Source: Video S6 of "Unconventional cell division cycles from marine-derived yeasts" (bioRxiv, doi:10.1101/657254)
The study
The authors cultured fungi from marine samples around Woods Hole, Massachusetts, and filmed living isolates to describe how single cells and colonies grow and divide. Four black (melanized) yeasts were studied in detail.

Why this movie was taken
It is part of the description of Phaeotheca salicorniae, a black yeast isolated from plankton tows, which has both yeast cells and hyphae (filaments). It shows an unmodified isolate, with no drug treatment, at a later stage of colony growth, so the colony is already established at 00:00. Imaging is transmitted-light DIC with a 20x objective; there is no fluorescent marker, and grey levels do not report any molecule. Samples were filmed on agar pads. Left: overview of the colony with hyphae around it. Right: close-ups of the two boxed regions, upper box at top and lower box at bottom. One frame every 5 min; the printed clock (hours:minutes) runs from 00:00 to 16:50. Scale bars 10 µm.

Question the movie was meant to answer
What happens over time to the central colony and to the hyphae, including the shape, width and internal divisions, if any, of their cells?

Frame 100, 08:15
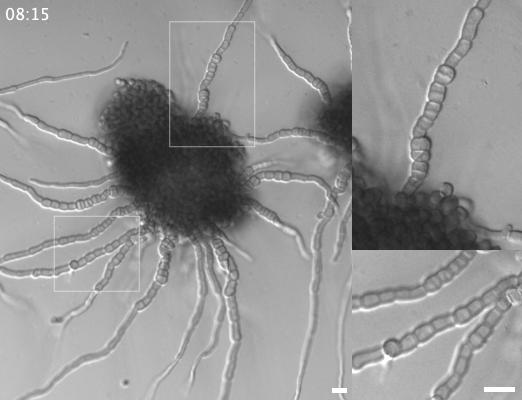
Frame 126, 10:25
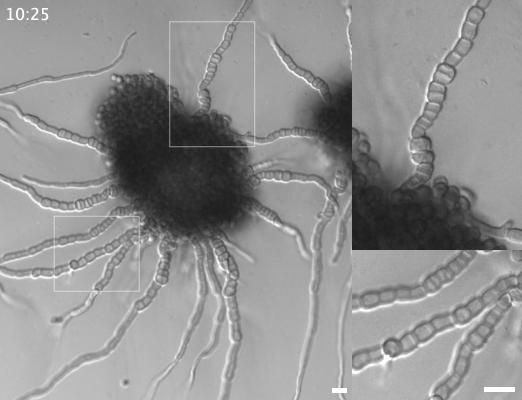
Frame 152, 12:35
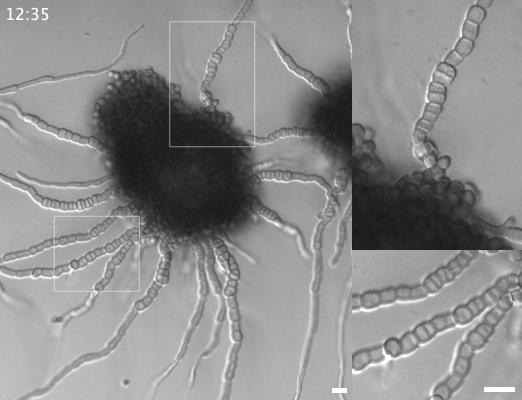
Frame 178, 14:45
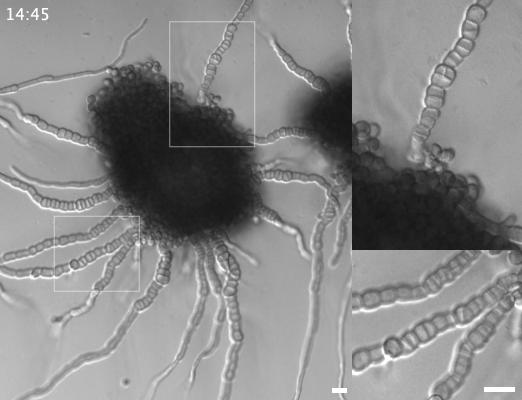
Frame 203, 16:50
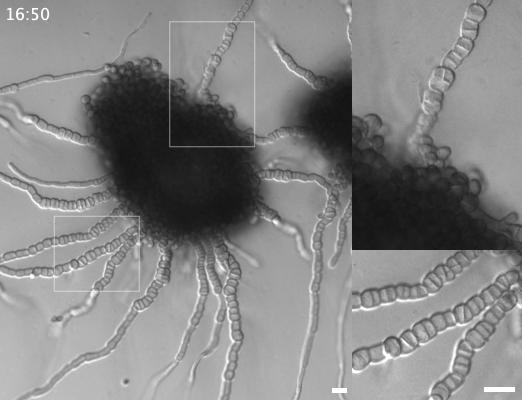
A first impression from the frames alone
A hyphal base breaks up into loose, smaller round cells within about 2.5 hours. Seen: the basal compartments are still stacked at about 10:45. Angled internal boundaries and a side bulge appear by about 11:10, and a sphere roughly 4 µm wide stands out by about 11:50. At least five small round cells lie loose by about 13:40, several of them smaller than the parent compartments. Established: endoconidial black fungi form daughters inside a mother wall. Inference: a septate tube is partitioned internally and then frees yeast-like cells, so hypha-to-yeast conversion needs no tip or classical budding. The speed contrasts with about 11 hours of quiet swelling and septation beforehand, which suggests a trigger such as wall failure. No empty wall is seen, so budding and simple separation remain open.

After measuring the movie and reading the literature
A filament's base splits into round yeast-like cells
At the root of one filament of a black marine fungus, cells already walled off inside the tube come apart in sudden steps and round up, beside what may be a strip of torn old wall; the authors already say that these filaments burst into yeast-like cells.

What was claimed: the base of a septate hypha of Phaeotheca salicorniae breaks into loose round cells in about 2.5 h after a quiet period, through internal partition and release.

What is there: the break-up is real, in 1 of 14 hyphal bases. The chain is stacked at 10:45, opens on one side by about 11:00, and a round cell swings out at about 11:50. More separations follow at 12:30, 13:00 and 13:25, giving five outlined round cells at 13:35. Change is concentrated in a few 5-min steps: the six largest of 202 transitions fall in frames 143-163. The same measure finds the event in the overview; 11 of the 13 other bases show nothing comparable and two give unresolved candidates. Repeated frames, drift and grey-level jumps do not explain it.

Where the cells come from: the first freed cell was one side of a compartment divided by an oblique wall at about 03:15-04:05, seven hours before the reader placed such walls. It measures about 12.6 µm² in place and 13-15 µm² outside, a difference within error; a bud would have started small. Later areas are less tidy: the sphere's two products sum to 18.7 against 14.8 µm², so growth is not excluded. Separation of pre-formed cells fits best. A strip beside the opening gives a second edge in 8 of 12 frames at 140-151, in none of 40 frames before, and in none of 48 profiles at intact sites. That it is torn old wall is inference; there is no wall dye or z-stack.

What sets the moment is untested. The colony margin advanced about 11 µm at one position, and the chain kinked from about 18° to 59° before opening. But this hypha also had oblique walls many hours before those in the lower box. One event cannot separate age from bending. Video S5, an earlier stage, shows no such step in 484 transitions.

The paper: it says cells near the colony septate, swell and make spherical cells inside hyphae, its model legend says the hypha 'bursts' with yeast-like cells, and the caption says hyphae revert to yeast. It allows that they may be spores. The freed cells here, 6.5-11.8 µm², are well below the 30-50 µm² at which the paper's hypha-derived yeast divide, so their identity is open. Related black fungi release cells by arthric secession. The biology is the authors' own finding; what is added is the step-by-step course in one hypha. Pulse-labelled wall, z-stacks, and hyphae with and without an advancing colony would settle the cause.

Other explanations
1. Budding from intact compartments (about 8%): the first cell does not start small and a gap opens beside it; later small cells could include buds, and areas do not exclude growth.
2. Colony cells rising from below (about 7% for the first cells): those are tracked frame by frame; one or two of the lowest cells overlie dark colony and are not excluded.
3. Septum splitting (arthric) with no outer wall torn (about 30%; a variant of the leading reading): the extra edge could be a defocused cell border.
4. Trigger: bending by the growing colony (about 35%) or maturity or another cause (about 65%). The kink preceded opening by hours, but age and bending are confounded, and neither was manipulated. The kink itself may partly reflect basal weakening.

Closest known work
Nearest: source preprint 10.1101/657254 (opened): same movie, same conclusion that hyphae burst into yeast-like cells. Left as new: only the stepwise course, starting size of the freed cell, a possible wall strip, and the preceding kink, in one hypha.
PMC7912809 (opened): Pseudotaeniolina globosa, meristematic hyphae releasing single cells by arthric secession; static images, other species.
PMC6361875 (opened): Aeminium ludgeri, swelling hyphae become meristematic conidial chains; static.
PMC12326175 (opened): Resinomelania, multiseptate hyphal swellings and arthric disarticulation; static.
PMC10914880 (opened): review naming endoconidiation and meristematic growth in black yeasts and citing the endoconidial genus Phaeotheca; no live release in the passages read.
PMC13064199 (opened): genomes including Neophaeotheca triangularis; no release morphology.
The original Phaeotheca descriptions were not opened.

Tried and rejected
Budding for the first cell: rejected by its starting size. Splice or intensity jump: jumps lie at 41 and 48 only. 'Quiet then sudden': rejected. My first statement that no other base breaks: withdrawn. With the upper base as positive control, 11 of 13 others have no transition above z 6, but LB1 has one (z 7.3, frame 140), where a rounded cell appears at the bent base, and Low4 has one (z 11.7, frame 153), which looks more like a shift of nearby colony cells; its swollen base is later replaced by unresolved small cells. Neither is counted as a repeat. Compression of the distal hypha: separation of two tracked points stays 20.0-20.6 µm at the frames listed from 41 to 131, although it had shrunk from 22.3 to 20.6 µm over the first 3 h. A misplaced ellipse at frame 169 is not used.

